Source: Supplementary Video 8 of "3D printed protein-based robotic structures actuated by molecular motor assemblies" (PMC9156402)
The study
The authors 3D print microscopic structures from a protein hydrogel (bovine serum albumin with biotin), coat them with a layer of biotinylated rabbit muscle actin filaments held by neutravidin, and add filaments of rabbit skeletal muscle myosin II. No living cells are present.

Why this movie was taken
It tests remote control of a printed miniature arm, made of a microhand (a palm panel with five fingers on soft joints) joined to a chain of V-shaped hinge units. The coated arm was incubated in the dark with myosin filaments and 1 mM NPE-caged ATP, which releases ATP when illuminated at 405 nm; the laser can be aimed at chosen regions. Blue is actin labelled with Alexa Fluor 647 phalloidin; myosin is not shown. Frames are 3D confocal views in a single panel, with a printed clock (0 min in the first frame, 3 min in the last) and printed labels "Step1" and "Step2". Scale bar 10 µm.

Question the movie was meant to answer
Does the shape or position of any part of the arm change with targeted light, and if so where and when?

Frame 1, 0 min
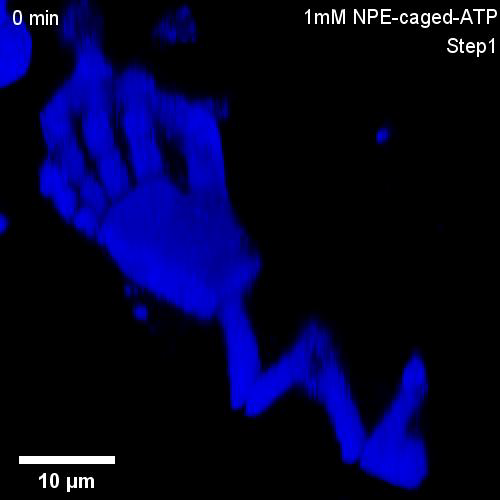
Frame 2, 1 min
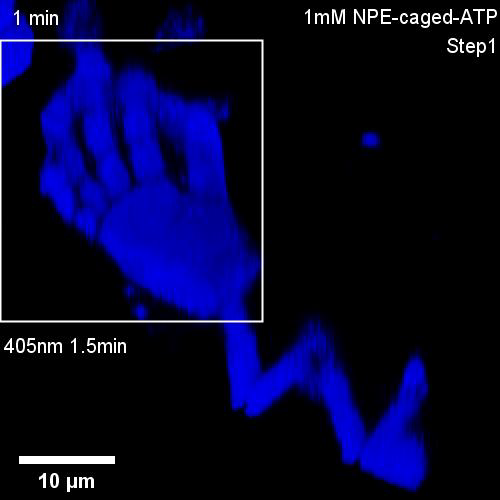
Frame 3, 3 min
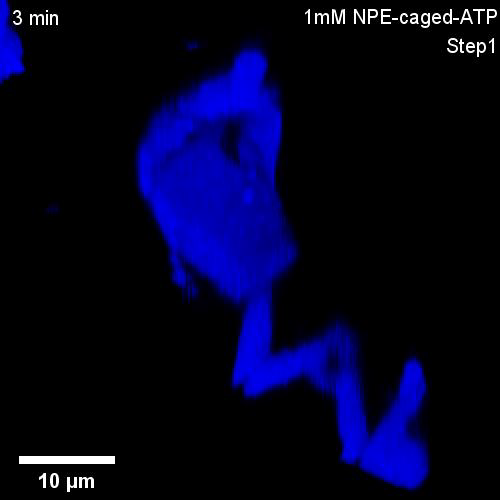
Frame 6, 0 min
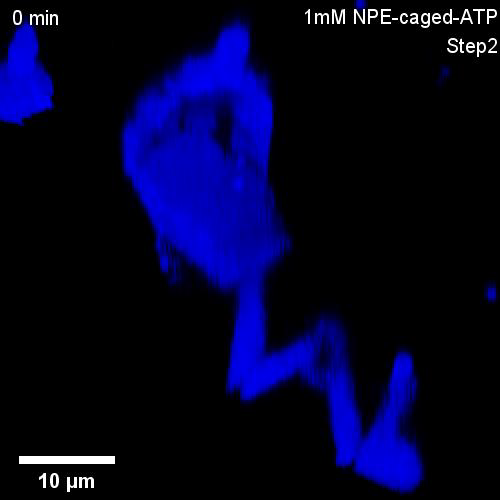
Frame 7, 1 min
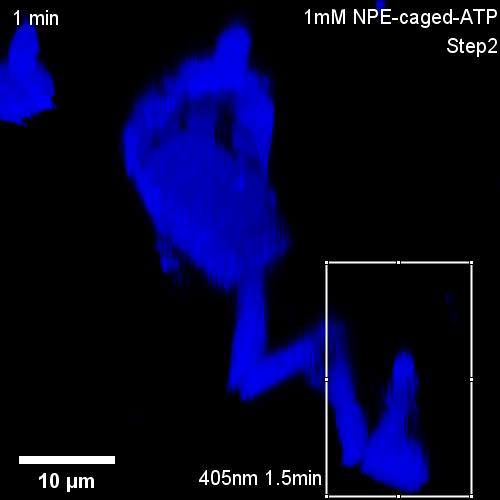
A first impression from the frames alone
An unlit distant hinge closes at the same time as the lit hand. Seen: the end hinge narrows from about 40° to 25° (note estimates) while its end block stays put, although the box covers only the hand. Known: ATP diffuses tens of µm in seconds, far less than the 1.5 min dose. Inference: aiming the light does not confine the fuel, so where the arm bends may depend on joint softness and myosin loading as much as on the box. This limits the claim of local control.

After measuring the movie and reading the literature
Far hinge bends when only hand is lit
In one movie of one printed protein arm (1 of 1 hand-only light doses), the hinge at the far end, about 17 µm outside the drawn light box, also closed, by 8–19° depending on how it is measured; the cause was not tested.

What cannot be tested comes first. This is one arm, one hand-only dose and one rendered view, with no frame between 1 and 3 min. There is no ATP map, no scavenger and no light aimed at empty solution. The movement is seen; its cause is inferred.

The arm has a hand, a braced zigzag and a fixed end block, with two soft 45° hinges in the chain: one beside the hand, one at the block. In Step1 the 405 nm box covers only the hand; the end hinge lies 16.8 µm from its nearest corner.

In 1 of 1 hand-only dose the end hinge closes. Limb angles give 49–52° before and 30–36° after, a change of 16–19°, against no more than about 3° in the dark minute before or the two minutes after. A coarser line from foot to apex gives only 8°, and the limb looks 6% shorter, so some out-of-plane tilt is possible. The block and fixed arm coincide without shift while the limb beside them swings away (overlap 0.92 against 0.58), so a turned camera is not the whole cause.

In Step2, with this hinge lit, limb angles close by another 9–10°; the foot-to-apex line cannot resolve it. Under uniform ATP in Video 7 the hinge goes from about 41° to 22–30°. A large part of the light-driven closure thus came while the hinge was outside the box.

The best reading is that activation reached the hinge. Released ATP needs about a second to cover the distance and the dose lasts 90 s; the Methods name no scavenger. Stray light, or a scan region unlike the drawn box, would look the same. Recoil after loss of a finger tether, or pull through the coat, is less likely: the start angle exceeds the printed one by only 4–7°, and the hinge in between closes less, 0–6°.

The first reader's wider claim, that joint softness and motor loading matter as much as the box, is not shown. Nor does one arm show that local control fails in general: Step2 added closure, and the authors present a 24 s dose on a network as local.

Fig. 4i pictures the off-target bend without comment, and the text calls the release spatially targeted. Spread of uncaged ATP into dark regions is established in a kinesin fluid. What is new is one instance in a printed arm: a useful caution. Deciding tests are light on empty solution at equal distance, a scavenger, a shorter dose and raw-stack angles.

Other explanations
1. Stray or out-of-focus 405 nm light, or a scan region that differs from the drawn box. For: a high-NA cone spreads with depth (established optics); the boxes are drawn on rendered views and the Step2 box shows editing handles. Against: 17 µm is far for an in-plane scan. About 0.20 (included in the 0.75); not separable here from diffused ATP.

2. Projection or view change as the main cause. For: systematic error up to about 8°, 6% limb shortening and only 8° by the foot-to-apex line; the clipped neighbouring object changes outline across 2 to 3. Against: block and fixed arm coincide at zero shift while the limb beside them moves; the known view change at 5 to 6 is worth 3–4°. About 0.10. The limb did move in any case; the 3D amount is open.

3. Passive transmission from the hand: tension through the continuous actin coat, or release of material that appears to run from a finger to the top of the frame in frames 1–2 and is gone in frame 3. For: stress can propagate outside an activated zone (PMC5007339); the start angle, 49–52°, is a little above the 45° design. Against: the intervening hinge closes less than the far one; recoil to 45° would explain only 4–7°. Not testable here. About 0.12.

4. Slow dark contraction from residual ATP. Against: little or no closure from 0 to 1 and 3 to 5 min, and 0.5–1.5 h prior incubation. About 0.03.

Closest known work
NEAREST, opened: PMC9630547. UV-uncaged ATP on one side of a kinesin–microtubule fluid; the active zone invades the dark zone in a diffusion-like way. Same: uncaged ATP does not stay where released and fuels motors elsewhere. Differs: kinesin fluid, larger scale, hours, no joints. What is left as new: only the instance, one off-target joint in one printed actomyosin arm.

PMC5007339 (opened): light-activated (blebbistatin) actomyosin discs; in its model, stress made inside propagates outside. Same: an effect outside the lit zone. Differs: mechanical route, not spreading fuel.

PMC5067607 (opened): light-inactivated blebbistatin, inferred to stay covalently on myosin, so activation remains local. A contrast case.

PMC9156402 (source, opened): pictures the off-target bend in Fig. 4i but does not discuss it.

PMC7349012 and PMC11077706: search results only, not opened.

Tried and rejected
Tests that could not be run: off-target dose, scavenger, shorter dose, ATP sensor, raw 3D angles, replicate arms. Tests run that came out partly against the first reading: limb length (6% shorter) and foot-to-apex angle (8°, not 16–19°), and the near hinge, first read as unchanged, closes by up to 6°. Camera rotation as the whole cause: rejected for 2 to 3. Angles are not compared across the Step1/Step2 cut, where the view changes. First-limb angles of frames 8–10 in a check and the strut/near-hinge fits of frame 8 in checks are unreliable and unused. Video 7 angles scatter (threshold-60 fits fail in some frames) and serve only as a range. Step2 finger curling and the clipped neighbouring object are not used as support. Literature searches for off-target contraction in caged-ATP actomyosin devices gave no direct match.

